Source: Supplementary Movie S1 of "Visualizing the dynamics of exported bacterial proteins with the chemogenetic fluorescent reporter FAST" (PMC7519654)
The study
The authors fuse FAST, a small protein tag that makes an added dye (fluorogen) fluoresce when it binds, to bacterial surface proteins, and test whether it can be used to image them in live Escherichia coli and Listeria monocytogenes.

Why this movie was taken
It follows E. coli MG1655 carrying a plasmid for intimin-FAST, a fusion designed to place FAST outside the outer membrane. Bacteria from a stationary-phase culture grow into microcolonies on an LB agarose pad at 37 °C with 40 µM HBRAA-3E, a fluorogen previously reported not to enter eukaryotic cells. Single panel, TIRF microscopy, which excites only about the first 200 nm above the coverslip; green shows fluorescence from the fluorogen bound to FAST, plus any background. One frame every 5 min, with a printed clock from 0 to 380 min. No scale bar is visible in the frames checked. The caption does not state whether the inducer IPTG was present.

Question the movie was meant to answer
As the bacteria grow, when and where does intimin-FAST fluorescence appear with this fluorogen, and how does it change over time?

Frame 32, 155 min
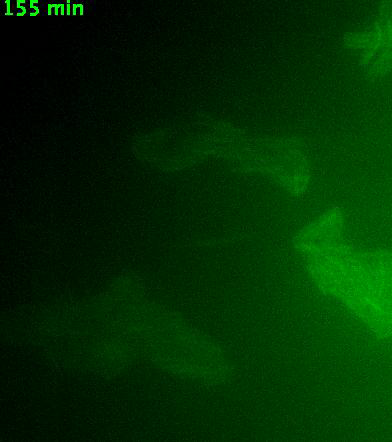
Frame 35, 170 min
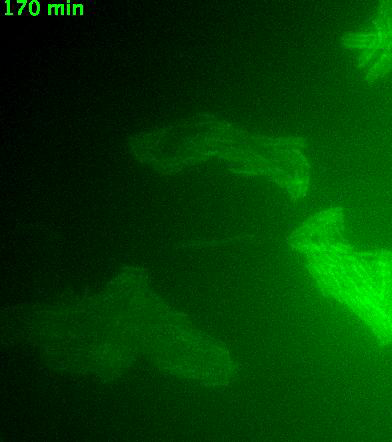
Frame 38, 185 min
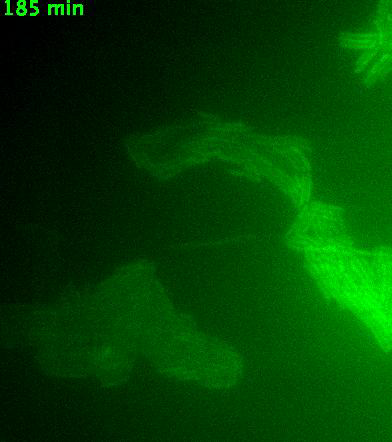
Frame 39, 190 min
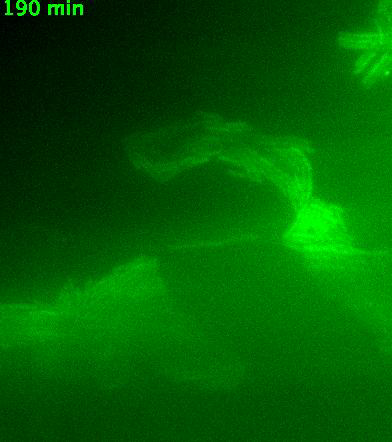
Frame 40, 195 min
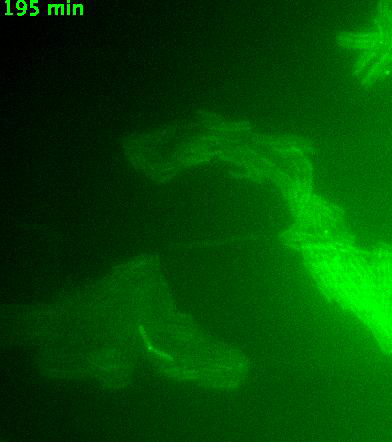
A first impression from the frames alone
Two joined rods flare just after the 190 min disturbance and leave a lasting bright point at their junction. Seen: a bent line, brightest at its bend, stands out at 195 min. By 205 min only a compact point remains, and it persists to the end. The rods lie near the edge of the region that became hazy at 190 min. Inference: the pair, probably sisters, may have been permeabilised together, after which dye-accessible fusion was lost or became inaccessible while an aggregate at the poles stayed bright. If the edge of the disturbed region was a real local lift of the cell layer, shear there could be the cause. If the cells died, the point would mark a ghost carried by its neighbours, which might fit its small early movement. This differs from the central flares, which are not reported to leave a point.

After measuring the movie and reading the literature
A brief bacterial flare leaves a lasting dot
Once in this movie, a bent chain of end-to-end E. coli lit up for a single frame and left a small bright dot near a cell's end for three hours, with no sign in the matching brightfield movie that the cells died, although what caused the flare is untested.

The observation is real, but it is one event. At 195 min a bent bright line lies in the lower-left colony; one frame later it is gone and a compact dot sits within 7 px of its brightest part. The site was unremarkable up to 185 min, and the dot was followed in every later frame to 380 min. It stands alone at 200 min, not 205.

The line is about one cell wide and overlies end-to-end cells in the matched brightfield movie, two or perhaps three. It carries at least five times the dot's signal, so it is not one particle's blurred track.

The first reader's mechanism is not supported. The 190 min event looks like a TIRF-channel fault: haze and doubled background, gone one frame later, while brightfield is sharp with cells in place. A lift of seconds between exposures cannot be excluded. The proposed refutation was to look for growth and division. No ghost, gap or rounding appears, and by eye the dot-bearing cell lengthens from about 19-22 to 25-26 px. My automated check with 20 neighbour traces was too noisy to confirm this, and division was not shown. Death is therefore unlikely but not excluded.

The counts limit any general claim. Of two multi-cell flares, one left a dot; of 54 permissive dot tracks, one began on a flare. In S3, 4 of 11 bright-rod detections gained a clearly new dot, in a colony where 35% of control positions had dots nearby. Still, the dot's start on the flare maximum is unlikely to be chance, roughly 1-2% by a post hoc estimate.

Both flares coincide with large field-brightness steps, ranking 2nd and 6th of 48, but four of the six largest steps have no clear flare. An optical or contact trigger is plausible and untested. My preferred account is that intact cells briefly gave more TIRF signal and that an intimin-FAST cluster remained near a pole. Reversible dye entry remains open.

The passages I read do not mention this event. The paper reports polar relocalisation in stationary phase and sudden 'agglutination' under mecillinam, and Fig S5, the plot for this experiment, has single-point spikes. Stable polar accumulation of old outer-membrane protein is known, over about a doubling. What remains new is a single flare-then-dot sequence in untreated cells, of modest interest.

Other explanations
1. Joint permeabilisation and death, dot = ghost or aggregate (about 12%). For: sudden brightness with a dye that barely crosses the outer membrane, then loss. Against: no ghost, gap or lysis in brightfield, and suggestive elongation. Kept open because the automated length test is unreliable and cell identity is slightly uncertain.
2. Reversible dye entry, cells survive, then sudden clustering (about 20%). For: a periplasmic pool is normally mostly hidden from HBRAA-3E (Fig 4), and the paper reports sudden 'agglutination' under mecillinam (Fig 5a). Against: rods also brighten in S3 with the permeant dye, so entry is not required; no dye-entry test.
3. Local lift and shear at 190 min (about 6%). Against: brightfield at 190 min is sharp with cells in place, and its frame differences are ordinary; TIRF haze and background (36 to 71, then 43) are gone one frame later. A lift of seconds between the two exposures is not excluded. The frame 33 flare has no haze before it.
4. Motion streak of one particle (about 5%). Against: flare carries at least 5 times the dot's signal and is wider.
5. Unrelated polar focus by coincidence (about 12%). For: 53 of 54 dot tracks have no flare at their start, and the other flare left none. Against: the dot starts on the flare maximum. From 4 dot births in 47 frames in that colony, chance overlap with the flare path within 3 frames is roughly 1-2% (hand estimate, post hoc).

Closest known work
Nearest: PMC7519654 (source, opened). Same fusion; polar foci in stationary phase and a sudden dot under mecillinam. What is left as new: one event in untreated, growing cells where a one-frame flare of a cell file precedes the dot.
PMC11912417 (opened, passages): old OmpF gathers at poles and is immobile. Same: stable polar material. Differs: about one doubling, not 5 min; no flare.
PMC5856753 (opened, passages): E. coli adheres more at old poles; force drops after abrupt pole displacement. Makes changing cell-glass contact plausible; no flares in passages read.
PMC4834629 (opened, passages): explosive lysis in P. aeruginosa makes vesicles; cells round up and vanish, not seen here.
PMC12663178 (abstract only): cavitation permeabilises an E. coli monolayer; different, much stronger force.

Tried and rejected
Flare search through S1: recovers the visible frame 33 and 40 events; other hits are early low-signal noise, frame 39 haze, and weak hits at frames 52 and 66 not followed up.
Motion blur: rejected on signal and width.
Dots preceded by flares in S1: 1 of 54; the flare-then-dot sequence is not a rule.
S3 rods leaving dots: first scored 9 of 11 against a 35% control, but only 4 of 11 gained a clearly new dot once the frames before were checked. My earlier by-eye example at (220, 348) had one of six prior frames with a dot nearby and its pole was already bright during the flare, so I no longer count it as a clean repeat.
Automated length tracking with neighbour control: noisy, merges neighbouring cells, inconclusive. Whole-field colony area grew 1.19-fold over the same frames.
Single-pixel brightfield intensity at the dot: 107-165 with registration error, unused.
Registration correlation is modest, 0.28-0.36.

